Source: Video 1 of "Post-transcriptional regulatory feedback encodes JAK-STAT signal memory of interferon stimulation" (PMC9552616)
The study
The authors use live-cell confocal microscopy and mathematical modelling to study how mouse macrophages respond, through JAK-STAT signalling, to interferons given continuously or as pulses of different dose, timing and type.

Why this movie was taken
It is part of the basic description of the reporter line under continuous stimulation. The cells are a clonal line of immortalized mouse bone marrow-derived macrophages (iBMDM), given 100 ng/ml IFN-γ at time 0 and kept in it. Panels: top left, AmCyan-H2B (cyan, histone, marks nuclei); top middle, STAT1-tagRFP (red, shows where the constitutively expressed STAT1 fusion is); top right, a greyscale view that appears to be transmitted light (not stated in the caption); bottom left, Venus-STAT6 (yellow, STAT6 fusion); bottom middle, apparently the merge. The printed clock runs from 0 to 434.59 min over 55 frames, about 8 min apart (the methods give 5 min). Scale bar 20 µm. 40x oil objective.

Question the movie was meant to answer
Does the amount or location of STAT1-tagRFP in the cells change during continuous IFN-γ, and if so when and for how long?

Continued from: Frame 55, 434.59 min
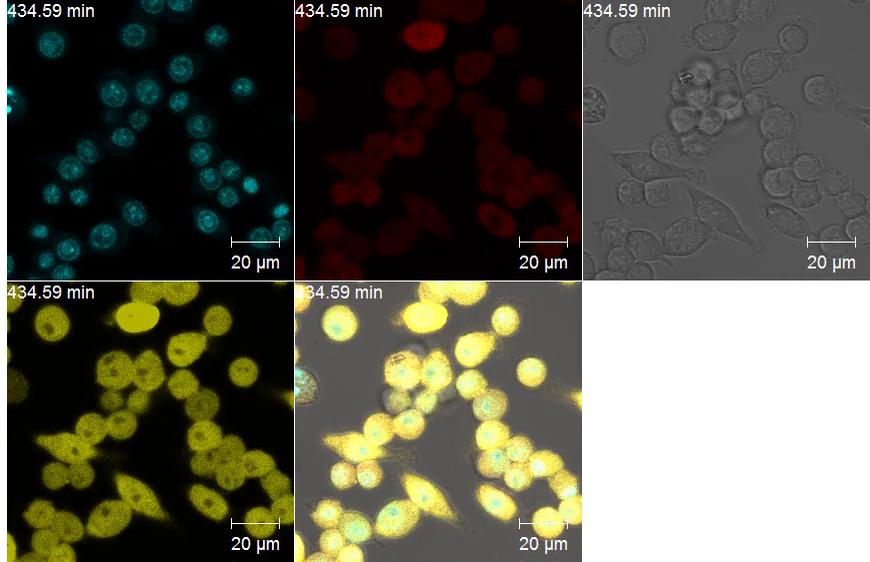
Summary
In other cells, IFN-γ activates JAK1 and JAK2, which phosphorylate STAT1. STAT1 dimers then enter the nucleus through importins, and phosphatases and SOCS1 oppose them. In these macrophages, STAT1-tagRFP stayed in a cytoplasmic ring around a dark nucleus until about 107 min. It evened out across the nuclear envelope by 115 to 123 min, and nearly all cells had bright nuclei and dimming cytoplasm by 139 to 147 min. Nuclear STAT1 peaked at about 170 to 190 min, at five to six times the cytoplasmic level. The ratio then fell continuously from about 200 min, to half its peak by 275 min and nearly even in most cells by 395 to 435 min. Probably import exceeded export, then balanced it briefly, then fell behind as JAK activity declined; the movie measures none of these rates.

Venus-STAT6 stayed broadly even, so the shift was selective for STAT1. Several cells divided from about 195 min onward. Their STAT1 dispersed when chromosomes condensed, and daughters regained nuclear STAT1 within about 8 to 16 min.

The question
The movie answers this for location. The nuclear-to-cytoplasmic ratio of STAT1 is about 0.6 to 0.7 at rest, 1.2 at 122.6 min, 5.6 at 178.6 min, 2.8 at 274.6 min, 2.0 at 314.6 min and 1.2 at 434.6 min, while STAT6 stays near 1.1. Nuclear enrichment is clear from about 131 to 139 min until about 350 min in roughly half of the cells, and longer in some. STAT1 therefore leaves the nucleus while IFN-γ is reportedly still present; only one cell clearly restores the resting dark nucleus.

Amount shows no convincing change. The average signal holds within about a tenth until 187 min, with a small bump when STAT1 gathers in nuclei that an optical section through them would exaggerate. It ends about a third dimmer, but one granular edge cell that never relocated STAT1 dims by a similar fraction, so bleaching could explain the loss. That comparison rests on a single, perhaps dying cell. There is no untreated control, and phosphorylation is not shown.

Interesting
1. Entry began late but nearly together, after about 107 min; in HeLa cells the lag is about 20 min (PMC3220678). The interval from 32 to 42.6 min is irregular and transmitted light drops across it, so IFN-γ may have been added or mixed then, which would still leave a lag of about 70 min. A slow step in the clone is the alternative. The delay on the printed clock is clear; its cause is not. A fluorescent tracer added with the ligand and phospho-STAT1 measured every few minutes would separate these.

2. Daughters reloaded STAT1 at every stage, but less strongly with time: the isolated cell's daughters reached at least 3.5 times the cytoplasmic level near 235 to 243 min, later daughters about 2.4 at 371 min, 2.2 at 419 min and nearly 2 at 427 min. Reloading may read out how much activated STAT1 remains. I am confident of the reloading, less of the decline, which rests on few cells. Tracking many divisions, with JAK inhibition and an import control, would test it.

3. STAT1 ended even rather than excluded from the nucleus in most cells, and cells declined at different rates: one lower-chain cell lost its pool by about 275 min, while the isolated cell's daughters kept a modest excess to the end. Low-level signalling may persist. I am moderately confident of the pattern. Longer imaging, ligand washout, a JAK inhibitor and Socs1-deficient cells would test this.

